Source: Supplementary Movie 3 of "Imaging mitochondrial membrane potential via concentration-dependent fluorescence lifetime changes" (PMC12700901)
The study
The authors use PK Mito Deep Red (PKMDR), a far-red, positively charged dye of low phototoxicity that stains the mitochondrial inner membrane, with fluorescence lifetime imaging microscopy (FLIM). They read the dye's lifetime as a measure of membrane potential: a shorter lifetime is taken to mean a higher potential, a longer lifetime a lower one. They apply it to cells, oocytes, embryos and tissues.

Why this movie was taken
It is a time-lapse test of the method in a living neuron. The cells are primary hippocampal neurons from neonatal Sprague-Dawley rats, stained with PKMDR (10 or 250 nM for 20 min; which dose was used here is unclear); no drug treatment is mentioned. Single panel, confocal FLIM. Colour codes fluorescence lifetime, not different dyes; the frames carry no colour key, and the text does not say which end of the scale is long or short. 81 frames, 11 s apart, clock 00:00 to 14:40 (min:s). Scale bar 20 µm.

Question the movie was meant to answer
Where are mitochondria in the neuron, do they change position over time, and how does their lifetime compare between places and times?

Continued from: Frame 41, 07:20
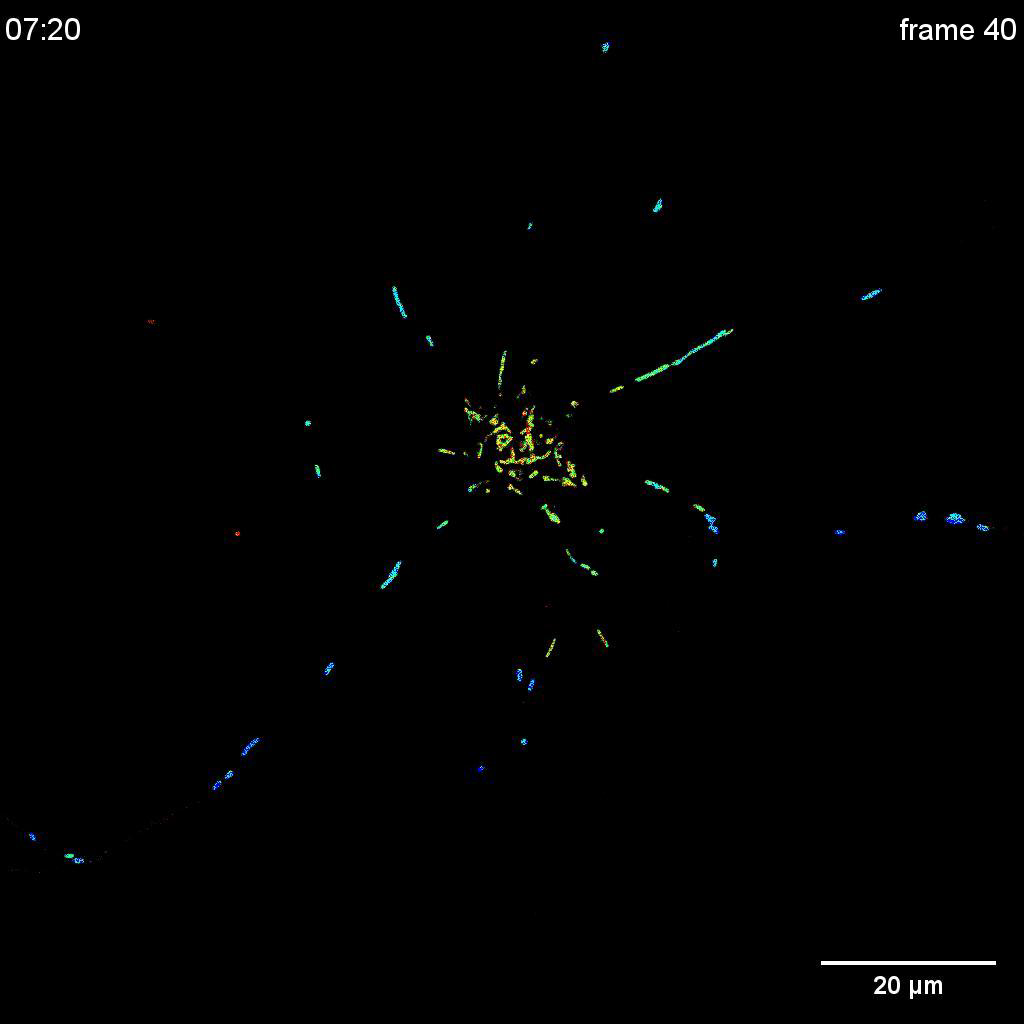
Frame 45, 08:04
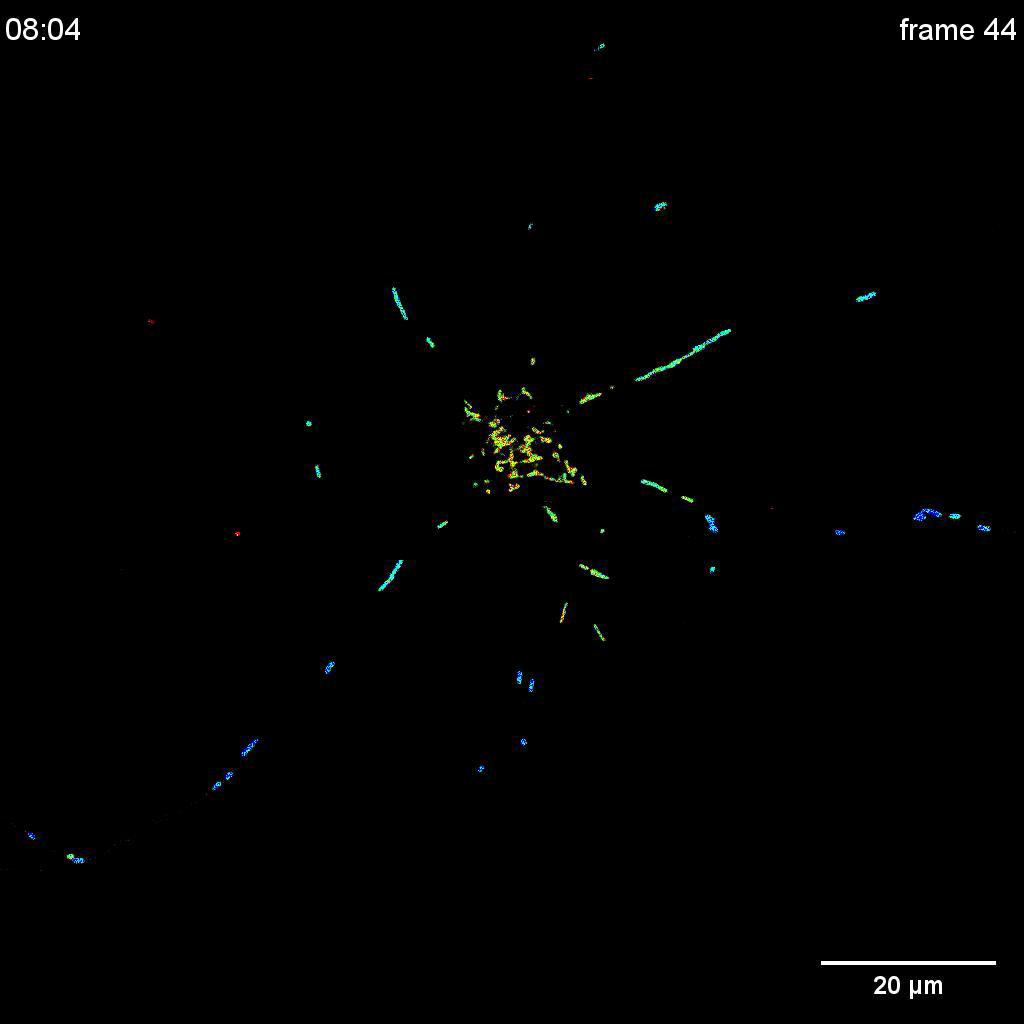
The neuron is now mainly pulling mitochondria back toward the soma, mostly in short runs that suggest dynein. The recent export that stopped short of a docked mitochondrion reverses and retreats about 3 µm, and an elongated one at the soma's edge withdraws into the somatic network by 07:42. Another soma-like mitochondrion steps about 2.5 µm outward, then returns about 3.5 µm within 11 s; its counterpart in a separate neurite moves about 3 µm inward in the last 11 s.

The two long docked mitochondria part by about 2 µm at 07:42 and look continuous again at 08:04, so their join at 07:20 was not lasting fusion. Their lifetimes now look more alike, which could reflect fusion this time or an overlying organelle. Near the soma, the thick body and its thin piece shorten together, spread and shorten again, favouring sliding over the earlier fission option.

Even a far-distal cluster rearranges: a distal-type portion apparently shifts to its inner neighbour, leaving a smaller intermediate-lifetime one, through fission or unmasked overlap. The gradient persists.

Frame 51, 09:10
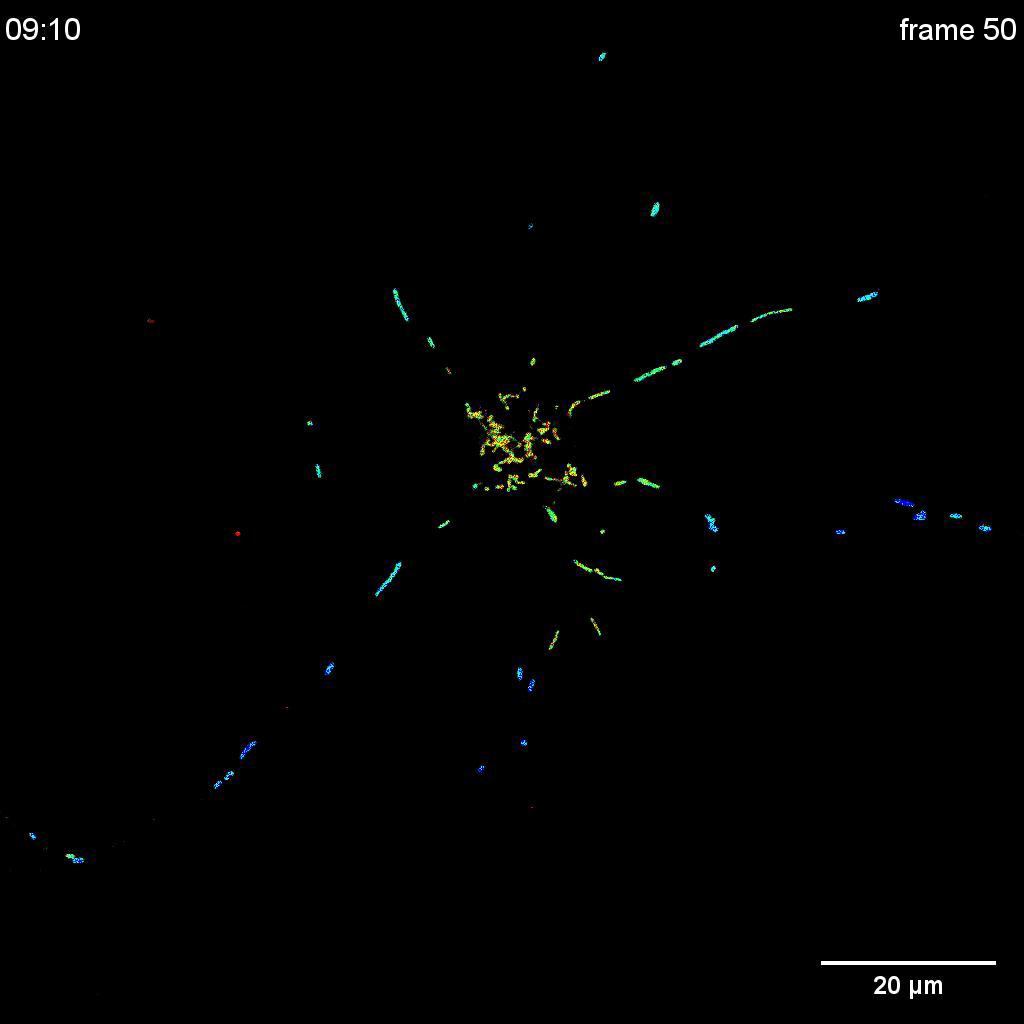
The neuron now separates mitochondria that had looked joined, showing that neurites carry travellers alongside docked organelles. From 08:26 the outer of the two long docked mitochondria resolves into parallel strands, and in the last 11 s a thin one appears about 6 µm beyond it (roughly 0.6 µm/s, suggesting kinesin). The one left behind regains its own lifetime, so the resemblance at 08:04 probably came from an overlying organelle rather than fusion.

In a neighbouring neurite, a soma-like mitochondrion slides over a docked one, reappears on its outer side at 08:37, then passes it to the soma side by 08:59, still soma-like, as if competing motors switched direction before dynein prevailed. Elsewhere, one steps about 3 µm outward, mostly after 08:48, and the thick body near the soma draws out into a thin chain again.

In the far-distal cluster, the distal-type portion moves about 3.5 µm inward, nearly all of it after 08:48, and clears its neighbour, favouring a passing organelle over the earlier fission option. It keeps its lifetime as it goes. The overall gradient persists.

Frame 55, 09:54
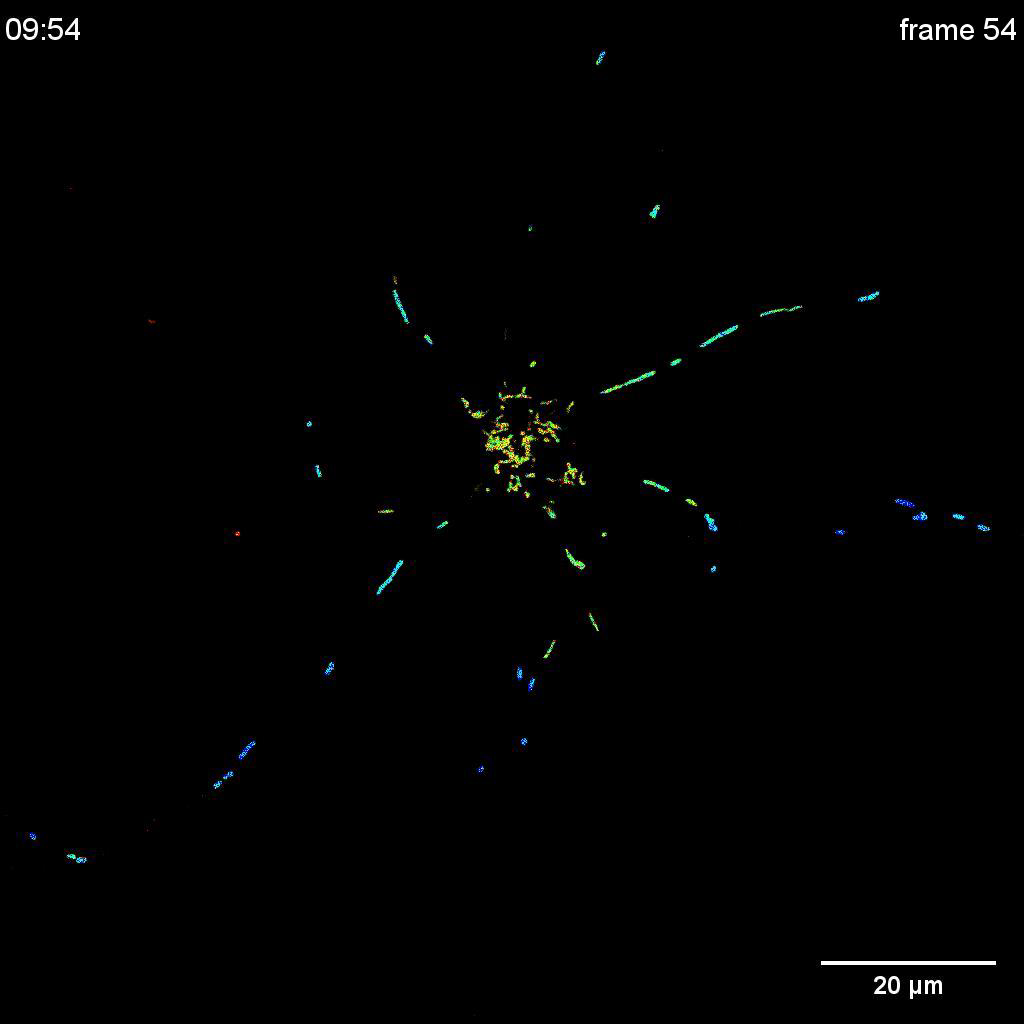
The neuron is now mainly exporting soma-like mitochondria, with kinesin probably driving several separate runs. In one neurite, a small mitochondrion waits near the soma until 09:21, reaches the first docked one by 09:32, is lost from view, and one probably the same emerges beyond the second by 09:54. That makes about 12 µm in 33 s, with its lifetime unchanged. In another, a mitochondrion merges in outline with a docked one for over 20 s, then apparently clears its outer side, again favouring passage over fusion. A thin one near the soma's edge at 09:43 probably becomes the one about 7.5 µm farther out 11 s later (0.7 µm/s).

One outward run instead ends at a docked mitochondrion: by 09:32 they form one long body, which shifts 1–2 µm back toward the soma by 09:54. Movement of both ends suggests tethering or fusion, but the inner end stays soma-like.

Near the soma, the thick body repeatedly shortens and extends, still favouring sliding. Most distal mitochondria stay docked and the gradient persists.

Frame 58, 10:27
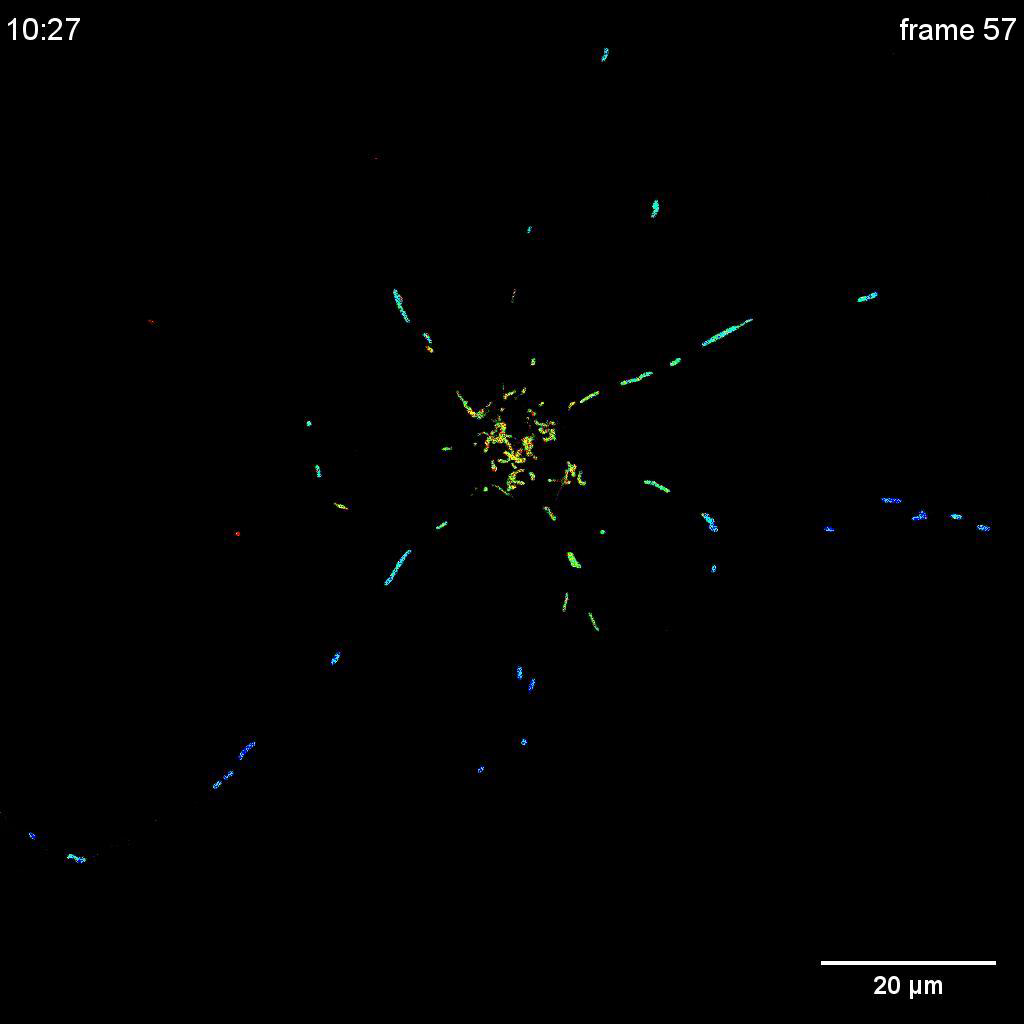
The neuron now runs export and retrieval side by side, with one exported mitochondrion reversing, as expected when kinesin gives way to dynein. The thin mitochondrion that had moved beyond the long docked one draws back about 5–6 µm and again lies along its outer end. In the same neurite, the long body formed by 09:32 splits by 10:05: its soma-like inner part retreats while the outer part stays put, so the tethering or fusion suggested earlier did not last.

In another neurite, a mitochondrion runs about 4 µm toward the soma in the last 11 s. Outward, one jumps almost 4 µm by 10:05 and then slows, and a soma-like one seen beside the soma at 10:16 advances about 5 µm (0.4 µm/s) to touch a docked mitochondrion, keeping its lifetime.

Several distal-type mitochondria, previously near-stationary, creep 1–1.5 µm inward, so docking is not absolute. The lifetime gradient persists.

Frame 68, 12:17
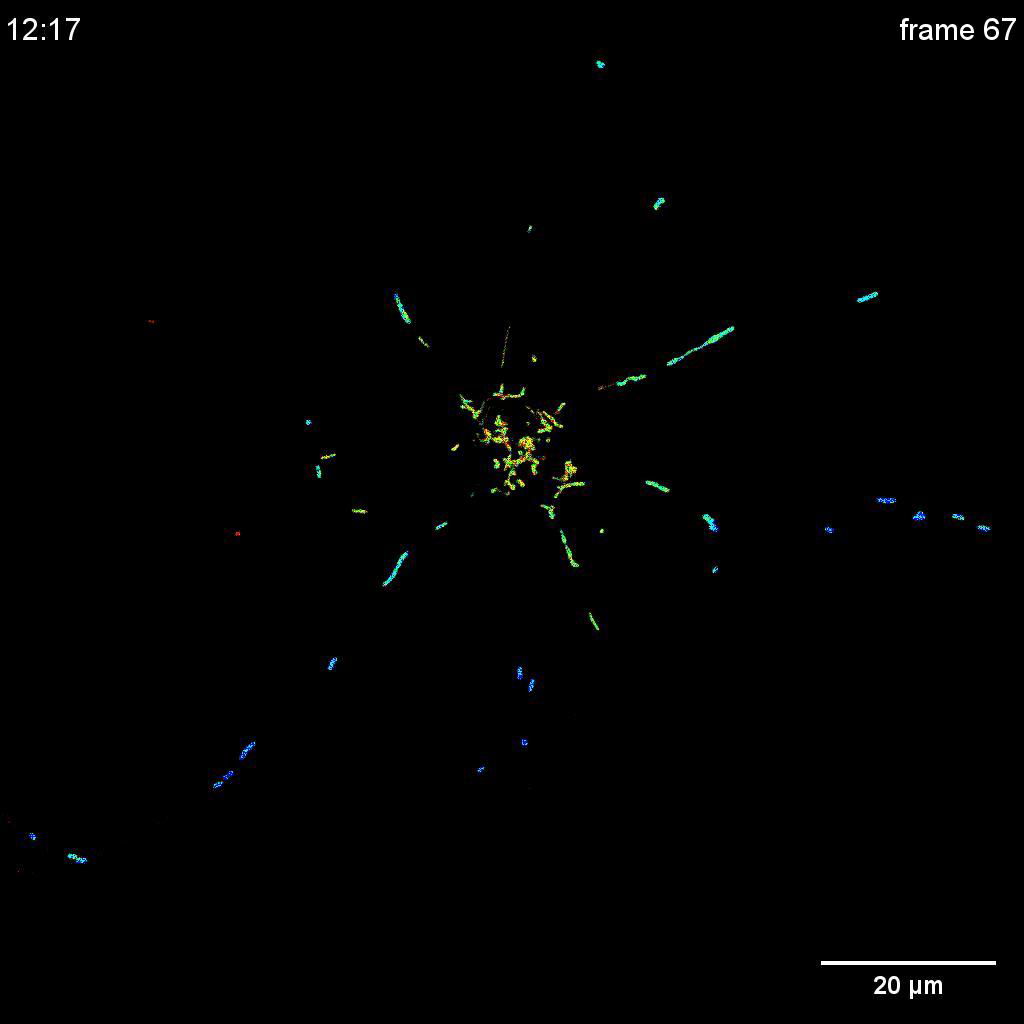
The neuron again combines export with retrieval, and even a proximal mitochondrion docked since the start lets go. After 11:11 it leaves with a soma-like companion, runs about 7 µm toward the cell body by 11:33, still unlike the soma in lifetime, and is gone by 11:44, probably into the somatic network. The run suggests dynein. A thin soma-like mitochondrion comes out and occupies the vacated stretch by 12:06.

In another neurite, a soma-like mitochondrion runs about 10 µm outward by 10:49 (roughly 0.45 µm/s), then stalls near docked distal ones, still soma-like over a minute later. A second follows it out but is back near the soma by 11:22. Nearby, one apparently runs about 8 µm inward, then drifts almost 6 µm back out, suggesting a change of motor.

The thin extension beyond the long docked mitochondrion disappears by 11:44. From 11:55 to 12:17 a thin strand lies on its soma side instead; passage of one traveller probably explains this, though fusion remains possible. Near the thick proximal body, a thin mitochondrion vanishes by 10:49 as the body lengthens and stays long. A very thin one newly emerges from the soma. Most distal mitochondria stay docked and the gradient persists.

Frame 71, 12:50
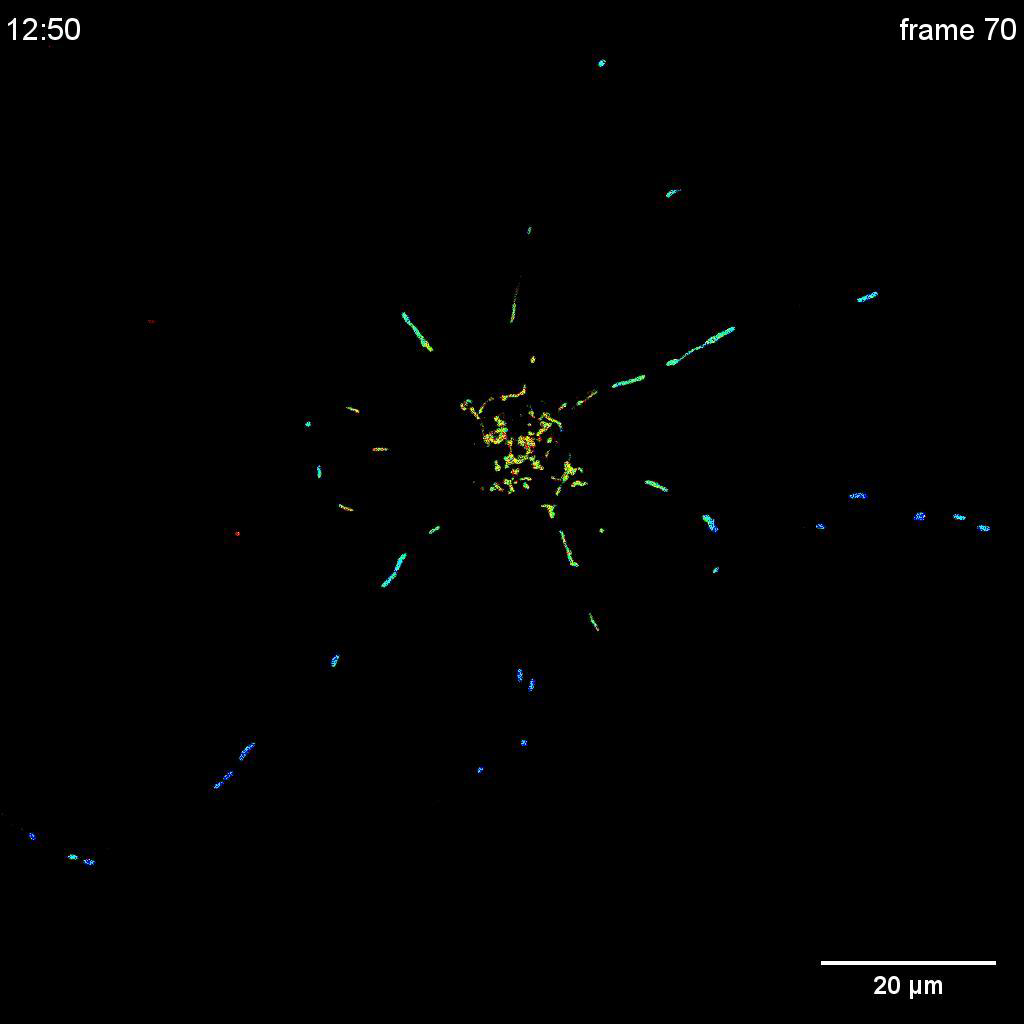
The neuron is again exporting and retrieving mitochondria at once, and even a distal-type one makes a motor-like run. Beside the soma, a soma-like mitochondrion starts outward and covers about 12 µm in 33 s, fastest between 12:28 and 12:39 (roughly 0.55 µm/s), which suggests kinesin. Nearby, one that had stalled among docked mitochondria probably runs about 6 µm back in the last 11 s, suggesting dynein. The very thin export advances about 6 µm by 12:39, and a thicker one follows from the soma to reach its inner end.

In the long neurite, the thin strand parts from its small inner neighbour at 12:28 and rejoins by 12:50, making the stable fusion left open at 12:17 unlikely. Elsewhere, a soma-like mitochondrion abuts a docked one and the combined body shifts about 2 µm inward, its ends still differing in lifetime, so tethering or overlap fits.

One distal-type mitochondrion moves about 3 µm inward within 11 s, then stops, so that lifetime does not preclude transport. The gradient persists.

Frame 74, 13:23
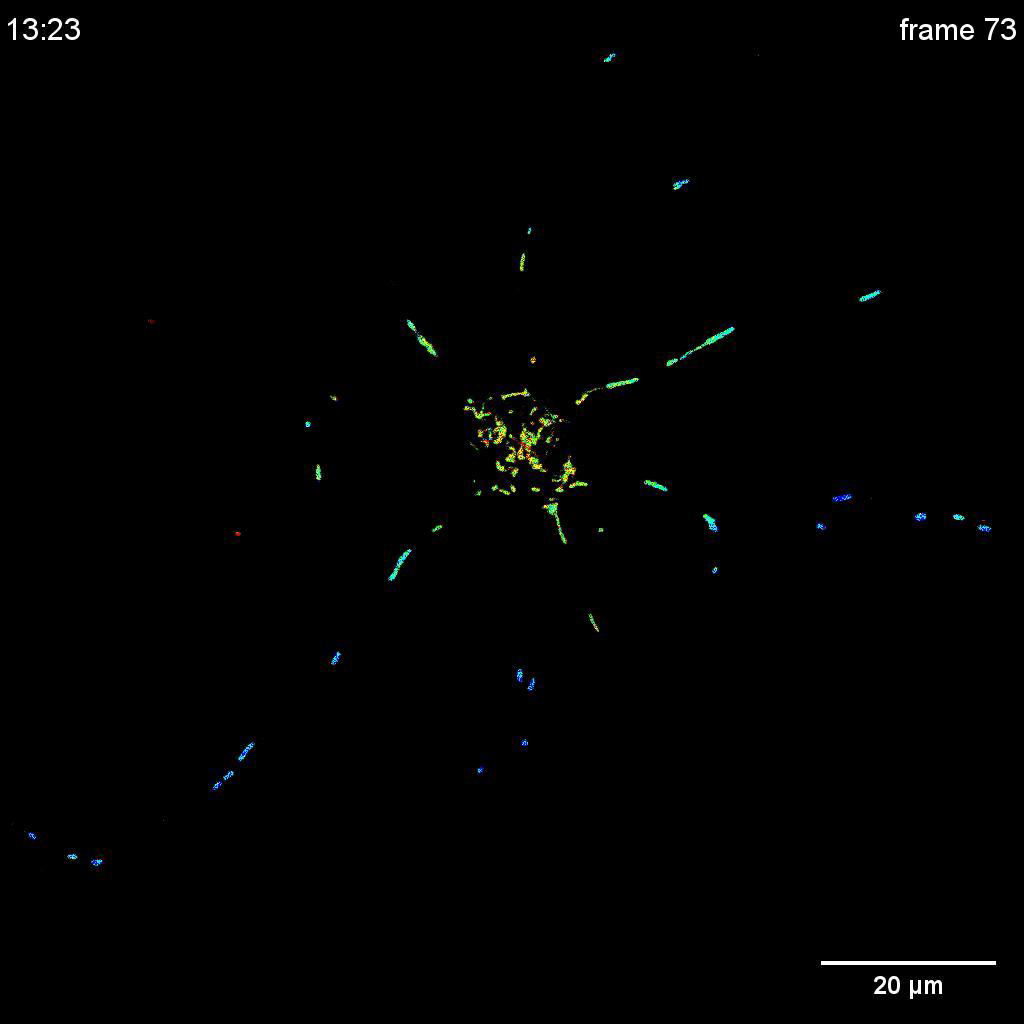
The neuron is again exporting and retrieving mitochondria together. One soma-like mitochondrion runs about 6 µm toward the cell body by 13:01 (roughly 0.5 µm/s, suggesting dynein) and is gone by 13:12, probably into the somatic network. Meanwhile, the thicker export advances about 5 µm outward and then pauses. A faint strand now trails on its soma side, so it probably passed the thin one.

The mitochondrion that had run 12 µm out of the soma by 12:50 creeps a few micrometres farther along its own neurite. In the adjacent one, a different soma-like traveller, stalled until about 12:39, moves outward again and reaches a docked mitochondrion by 13:12. The docked body lengthens and its lifetime moves toward the traveller's, initially at one end only. Fusion would fit, but so would an overlying organelle, the better explanation in similar earlier cases.

Beside the soma, the thick proximal body withdraws about 3 µm. A recent export stays linked by a thin strand to a docked mitochondrion, while keeping its own lifetime. One distal-type mitochondrion creeps 2 µm inward; the gradient persists.

